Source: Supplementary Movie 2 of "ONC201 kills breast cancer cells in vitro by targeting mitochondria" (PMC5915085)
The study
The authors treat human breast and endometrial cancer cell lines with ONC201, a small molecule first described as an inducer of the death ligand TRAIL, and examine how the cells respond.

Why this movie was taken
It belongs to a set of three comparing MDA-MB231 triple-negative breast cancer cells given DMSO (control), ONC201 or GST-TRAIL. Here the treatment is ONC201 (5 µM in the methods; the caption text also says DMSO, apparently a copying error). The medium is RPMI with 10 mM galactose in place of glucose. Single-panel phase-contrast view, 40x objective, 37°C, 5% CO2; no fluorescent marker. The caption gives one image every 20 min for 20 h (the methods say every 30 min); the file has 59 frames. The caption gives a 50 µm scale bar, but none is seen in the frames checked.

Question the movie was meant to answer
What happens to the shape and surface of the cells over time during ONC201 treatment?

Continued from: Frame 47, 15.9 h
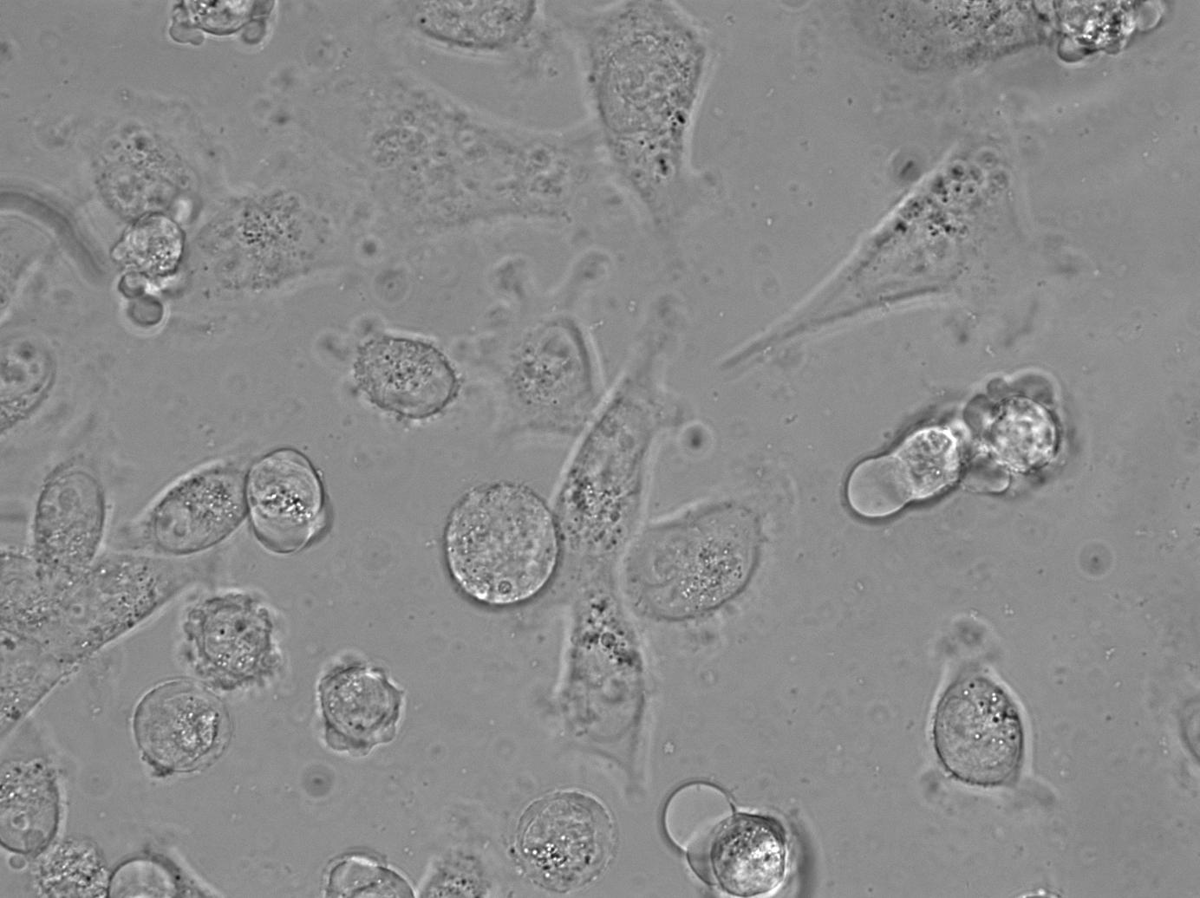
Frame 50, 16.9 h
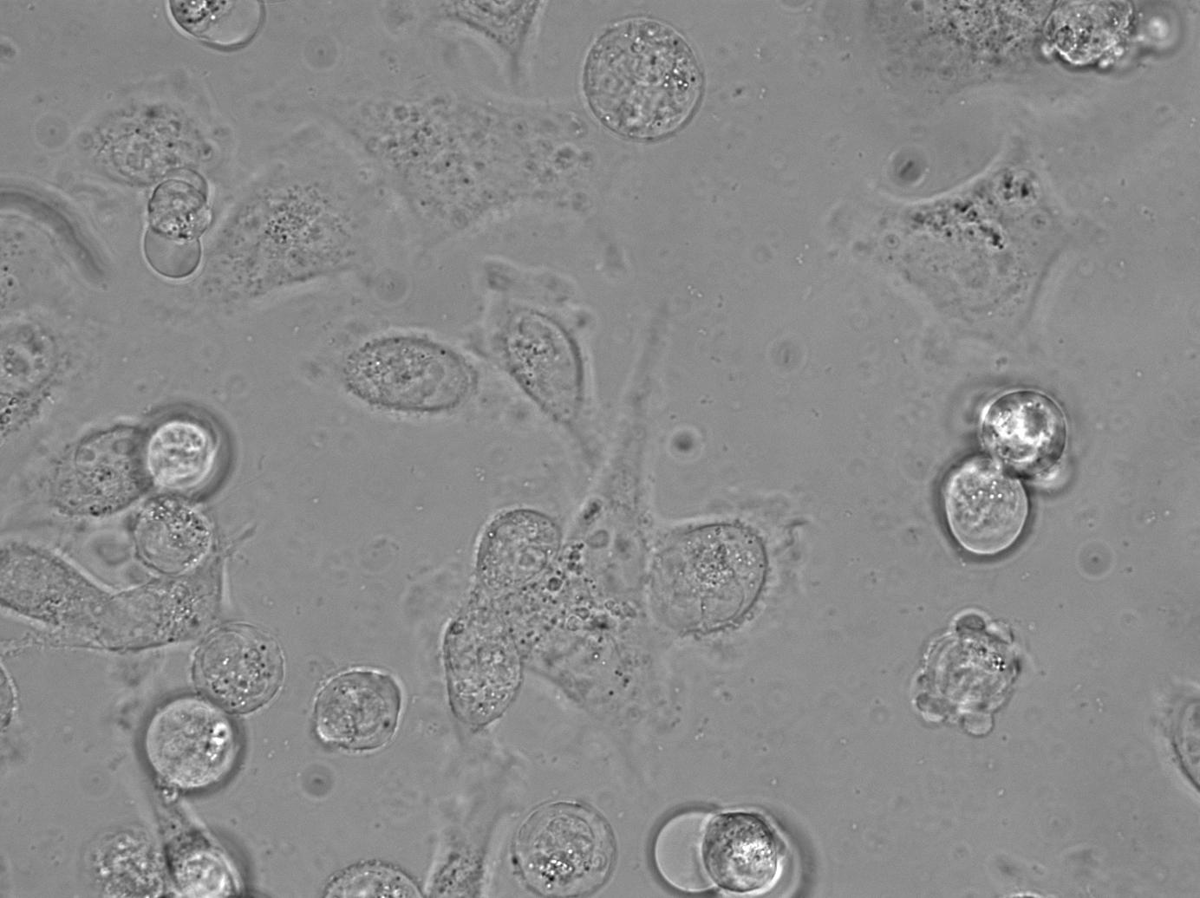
The ballooned cells now follow a common course, from many blebs to one large balloon, in places merging with the cell body. In the isolated right-hand cell, granular cytoplasm fills the balloon by 16.6 h, leaving only a thin clear rim, then a smooth, refractile oval. Its neighbour's lobes give way to a sphere, while cells at upper left and the top edge consolidate several blebs into one balloon. Failure of the cortex and of volume control would explain this, perhaps as a late phase of apoptosis; membrane rupture is untested.

The triangular cell's smoothing was temporary: it rounds by 16.2 h and blebs all over by 16.6 h, reviving the possibility of death.

The central sphere was mitotic: it divides by 16.6 h and its daughters flatten by 16.9 h. A spread cell near the top rounds smoothly, probably for mitosis, and the granule-bearing migrant at upper right withdraws its tail and respreads as a broad sheet. The population's energy supply has therefore not collapsed uniformly.

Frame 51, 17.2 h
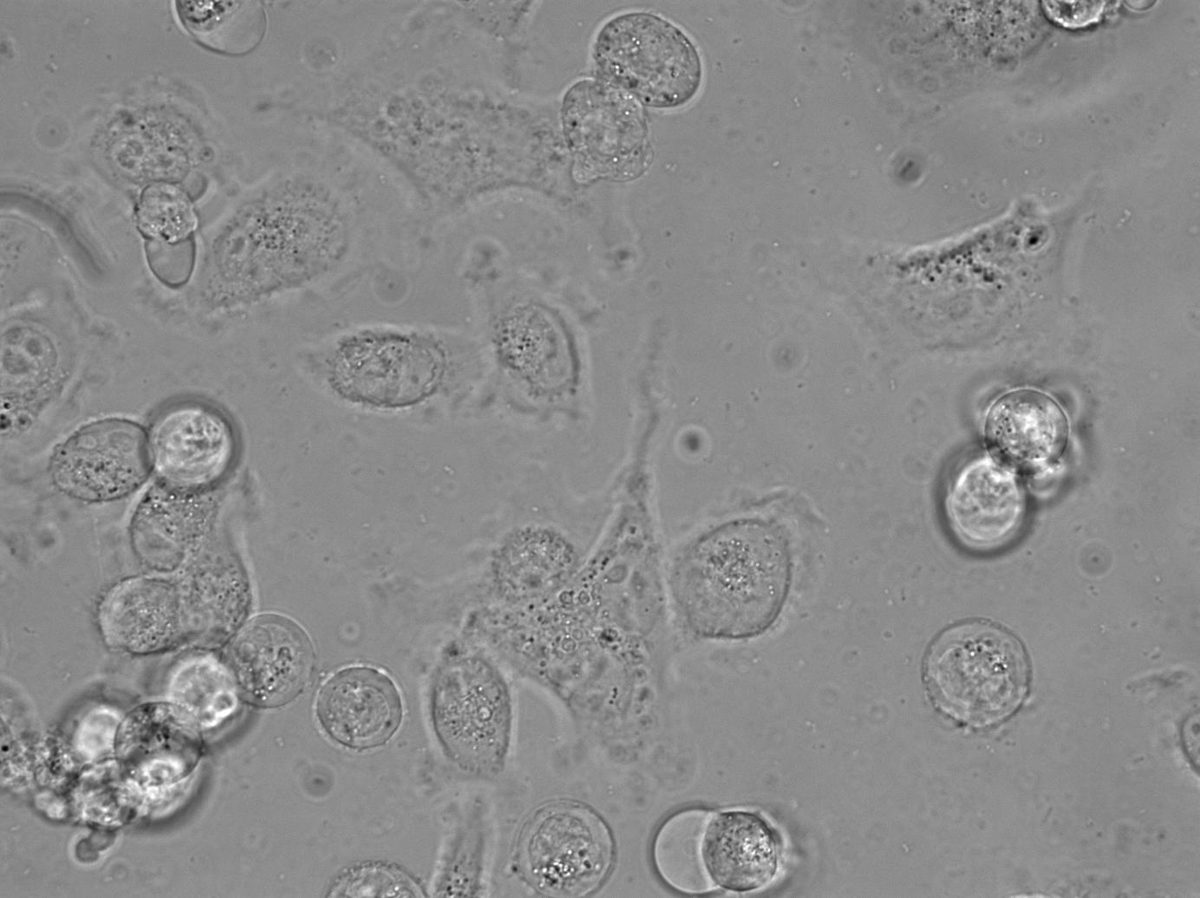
Rounding and loss of adhesion continue, but at least one blebbing cell can still repair its surface. The triangular cell, bumpy all over at 16.9 h, is now a smooth sphere without large balloons. Its cortex has probably rebuilt actin under the blebs and pulled them back, which needs ATP, so surface blebbing alone still does not mark irreversible death. It has not respread, so its fate is open.

At lower left, the long cell withdraws its distant end and shortens into a compact body, and its neighbour at the top of the group becomes a smooth oval, fitting myosin contraction outpacing adhesion. Below them, refractile spheres and granular material now form a clump. It is too abrupt to be local growth, so weakly attached or dying cells have probably drifted or been pulled together.

The large lower-edge balloon persists, suggesting a stalled bleb. The rounded cell near the top was mitotic, as suspected: it is now a pair, one daughter blebbing slightly.

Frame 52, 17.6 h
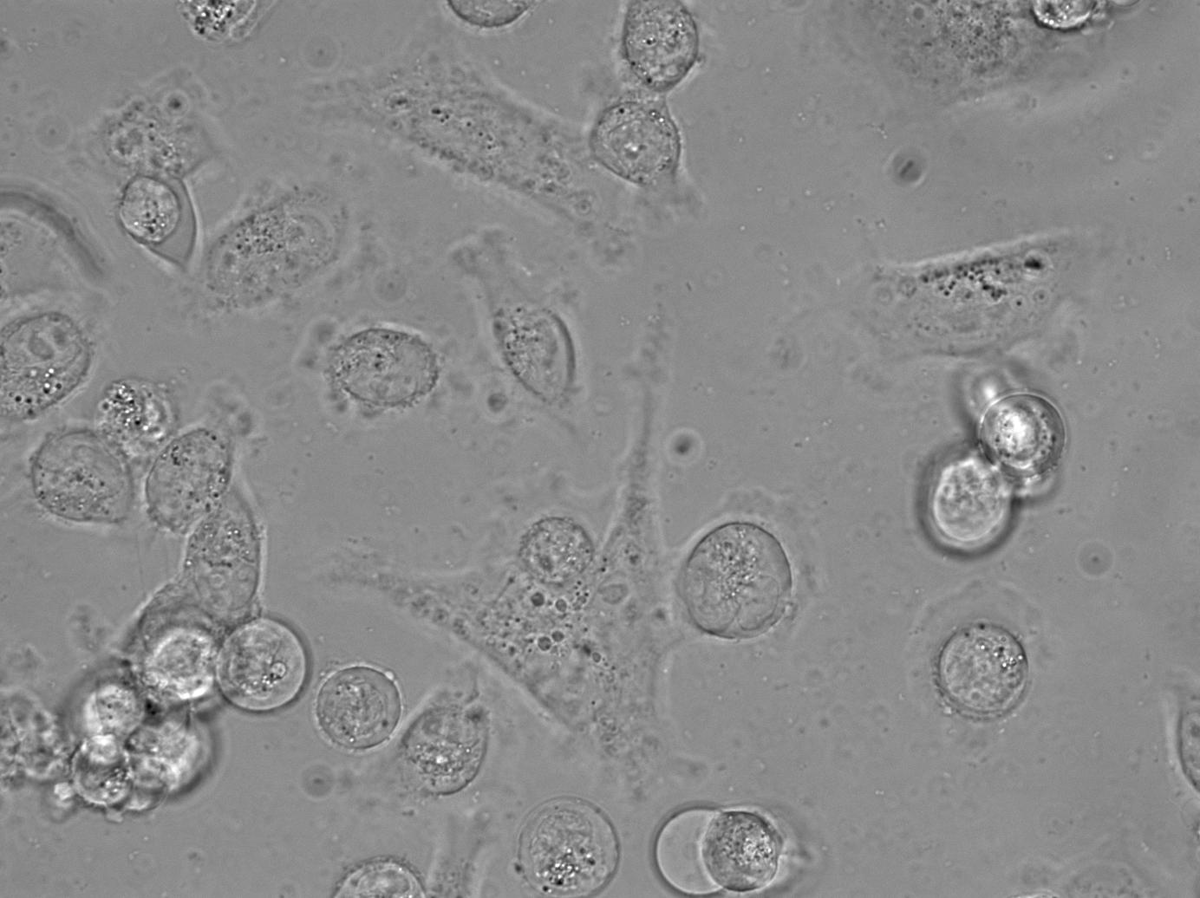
Rounding still competes with respreading. The formerly triangular cell, a smooth sphere at 17.2 h, now puts out a thin skirt of cytoplasm around its body. It has probably begun to re-form lamellipodia and adhesions, so it still has ATP and a working cortex; its earlier blebbing was not a commitment to death. The new daughters near the top pull apart and the lower one gains angular corners, the first sign of respreading, while the broad lower-centre cell extends a long arm toward the left-hand group.

Other cells lose ground: the elongated mid-left cell draws its lamella into an oval with a ragged fringe, and its lower-centre neighbour shortens. In the left-hand group, cells that overlapped broadly compact into separate ovals. The refractile sphere there, the cell whose clear lobes had closed around it, is gone, and a shrunken, granular, uneven body lies in its place; the sphere has probably burst and left its dense remains.

At upper left, the small cell's balloon becomes an angular, organelle-poor sleeve, perhaps re-anchored or stretched by its neighbour. The lower-edge balloon persists, so balloons can have different fates.

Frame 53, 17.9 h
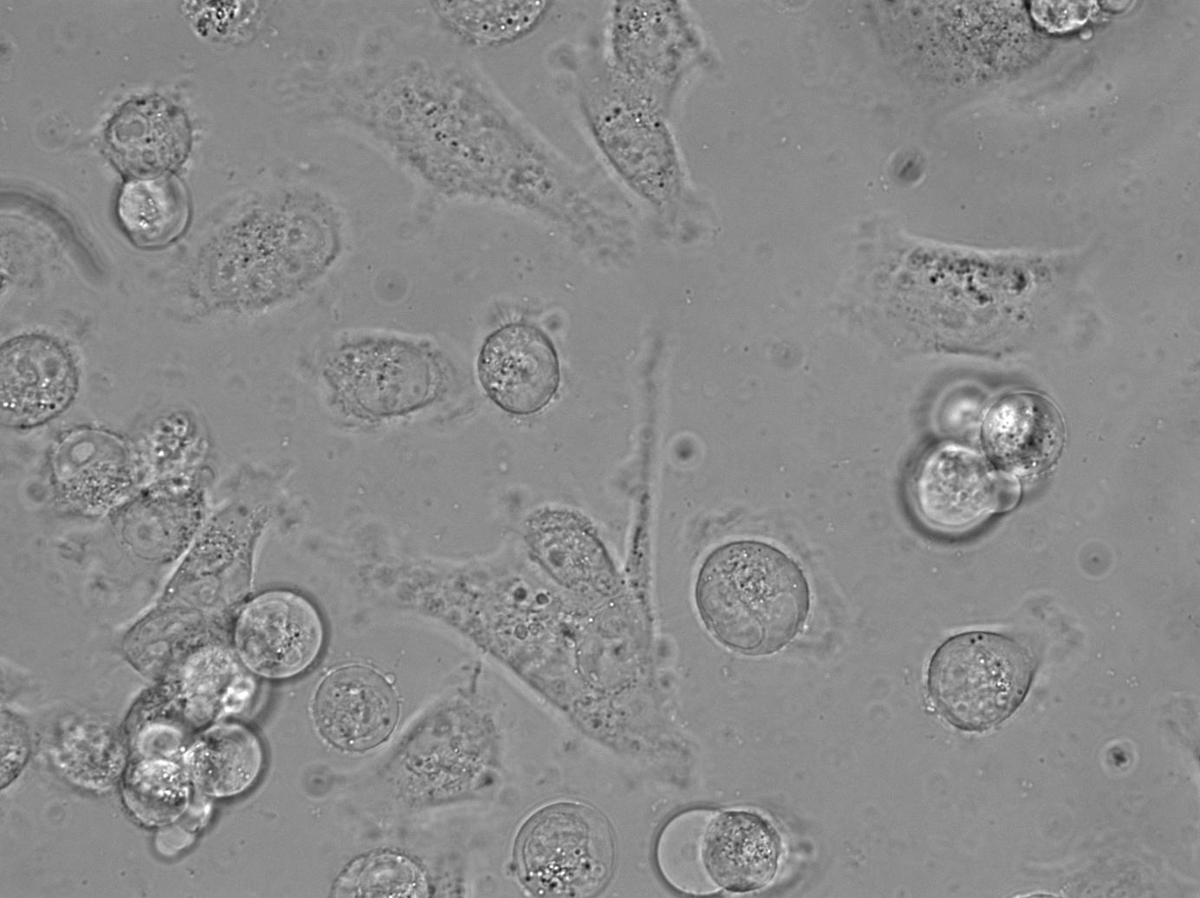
Many of the compacted cells are recovering shape, so contraction and adhesion are swinging back and forth rather than failing in one direction. In the left-hand group, the ovals flatten again: the long cell regains pointed corners and a thin front, and nuclei with nucleoli become clear as the cells thin. The mid-left oval and its lower-centre neighbour also extend new margins, and the daughters near the top lengthen further. The formerly triangular cell trades its all-round skirt for one tapered side, probably early repolarisation. Such actin and integrin work requires ATP, so these cells are not energetically exhausted.

Others contract within the same interval. The slender central cell becomes a nearly round body with small blebs; mitosis or detachment could explain it. At upper left, the flat neighbour rounds and the small cell's sleeve disappears into a sphere, which favours stretching by the neighbour over stable re-anchoring.

The right-hand dying pair bears clear lobes again, so merging of balloon and cell body was not a final state. The lower-edge balloon is unchanged.

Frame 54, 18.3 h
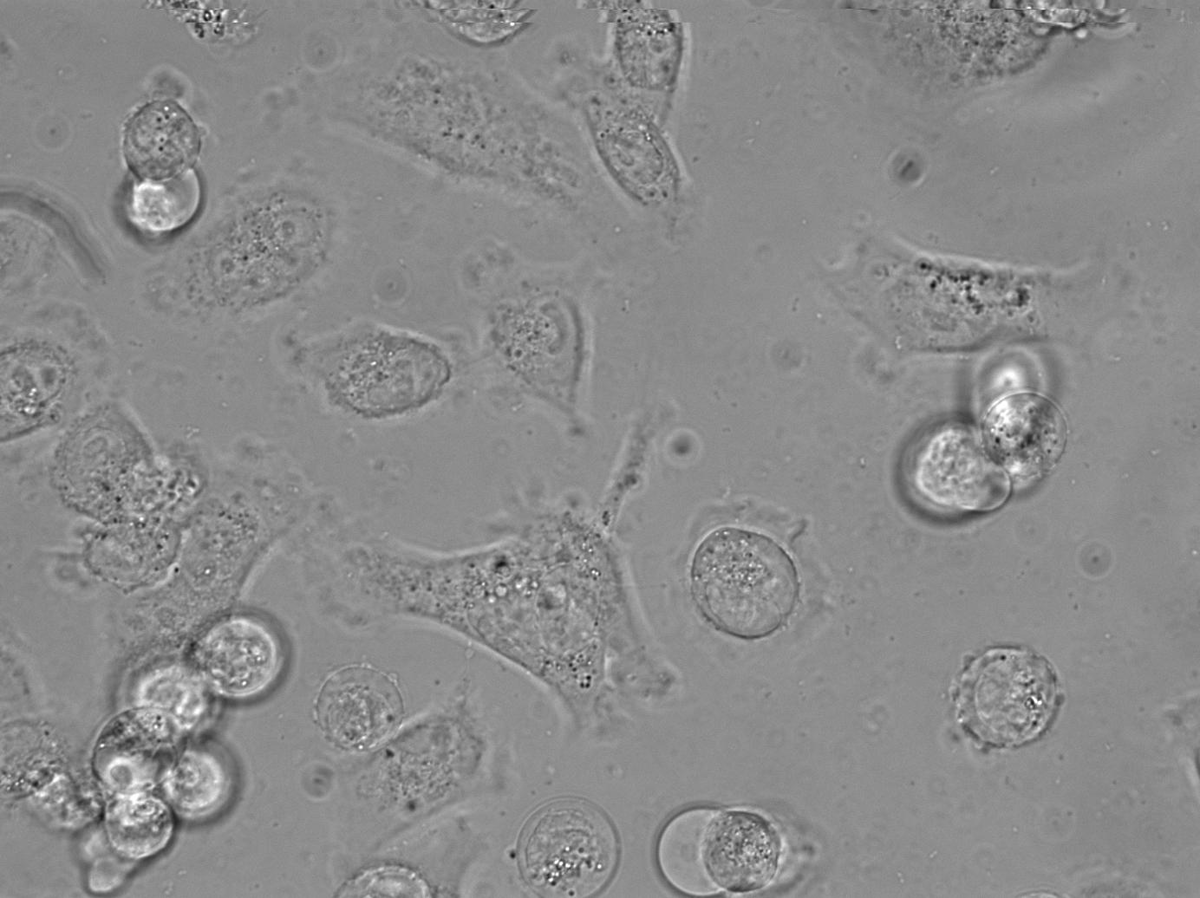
Recovery and failure now run side by side. The slender central cell, nearly round with small blebs at 17.9 h, has flattened into a tapered cell with one visible nucleus, so its rounding was neither mitosis nor lasting detachment but a reversible contraction. The left-hand group also thins and widens, its long cell losing its sharp edges, and the cell at the left edge puts out a broad skirt. This respreading needs actin assembly and new adhesions, hence ATP.

The formerly triangular cell goes the other way: its tapered side is gone and blebs ring it again, so my reading of early repolarisation was premature. It probably sits near a threshold where contraction repeatedly beats adhesion.

The isolated round cell beside the refractile clump has granular contents drawn to one side, leaving a clear crescent beneath a beaded membrane. This suggests fluid entry and cytoplasm detaching from the surface, probably late injury, though rupture remains untested. The clump's spheres shift together, fitting weak attachment; the lower-edge balloon persists.

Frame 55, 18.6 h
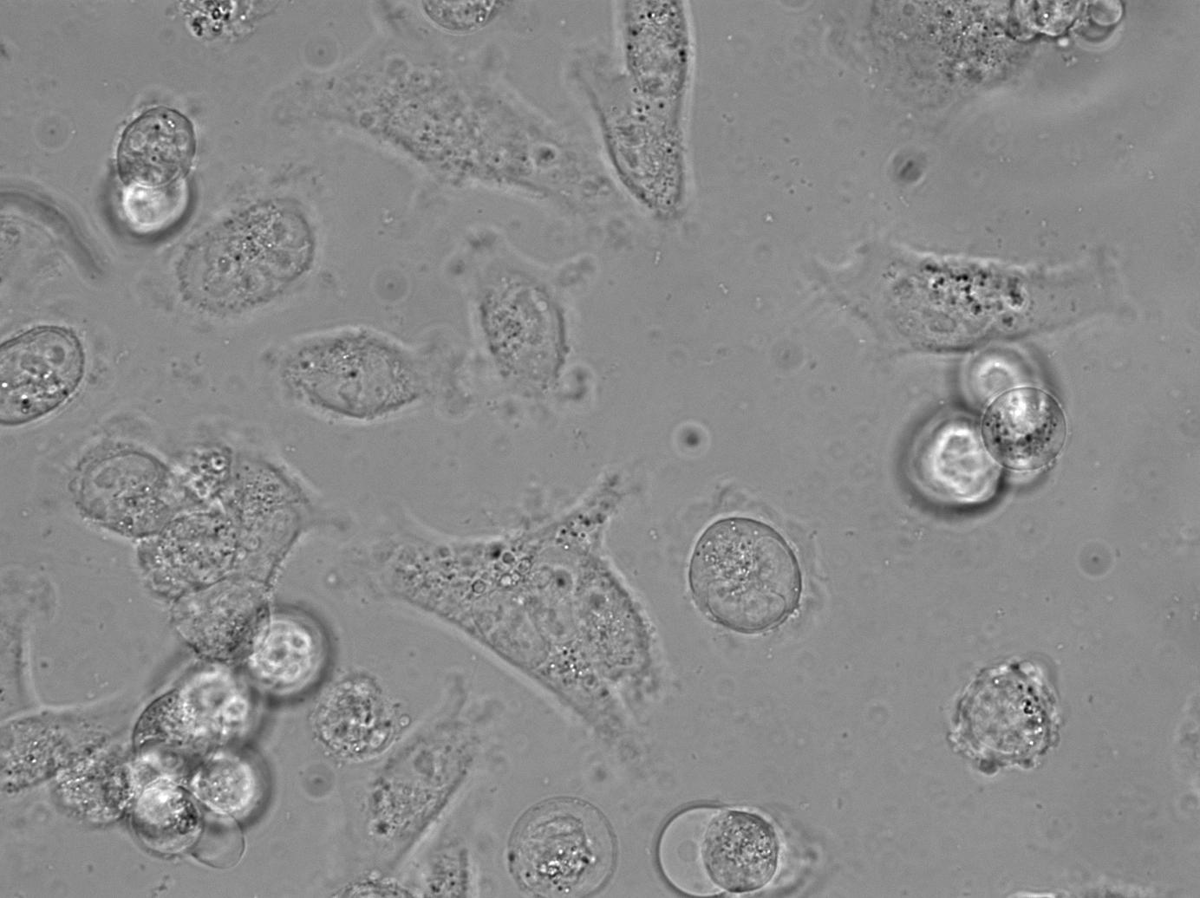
One damaged cell now probably fails for good. The isolated round cell beside the refractile clump loses both its clear crescent and the smooth membrane that bounded it, leaving a smaller, coarsely granular, lumpy body with a few small blebs. Its membrane has probably burst or collapsed onto shrunken contents, the expected end of the fluid entry suggested at 18.3 h; a dye that enters ruptured cells would be needed to prove it. By contrast, the rounded cell left of the lower-edge balloon keeps its clear rim, and the balloon itself persists, so a detached membrane can stay intact for hours.

Contraction again undoes recent respreading. The left-edge cell withdraws its skirt into a smooth oval, and the slender central cell loses its tapered tail, leaving lobed ends. The broad lower-centre cell shortens its long arm, and the formerly triangular cell blebs more coarsely. Myosin pull probably exceeds adhesion in each.

The daughters near the top still elongate, now lying as a tight, straight pair, so some cells retain working actin and adhesions.

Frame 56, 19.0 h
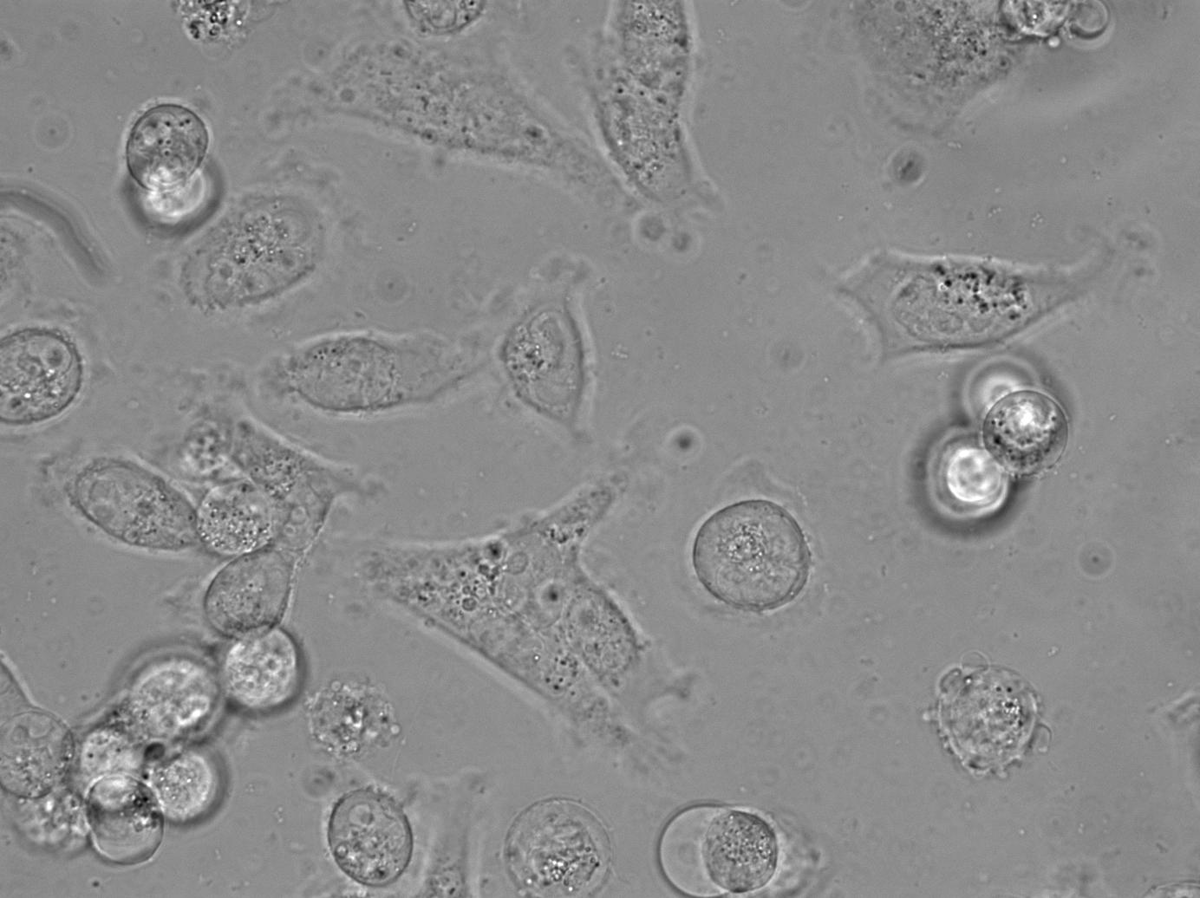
Contraction now dominates in the lower-left cells, probably because myosin pull exceeds adhesion. In the left-hand group, the flattened, overlapping cells draw apart into an elongated oval, a granular sphere and a smooth oval, while one stays thin and pointed. A cell at the left edge and another along the bottom also round up within the interval. Their outlines are mostly smooth, so this is adhesion loss without widespread blebbing, and earlier swings suggest it could reverse.

The slender central cell goes the other way: its lobed ends give way to a taut spindle with a visible nucleus, and the mid-left oval extends to meet it. The daughters near the top widen too, so actin and adhesion still work there.

The isolated round cell beside the clump stays a ragged, beaded mass with no smooth outline, which supports lasting collapse at 18.6 h. The formerly triangular cell bears thin-walled, paler blebs, perhaps retracting poorly. The lower-edge balloon is unchanged.

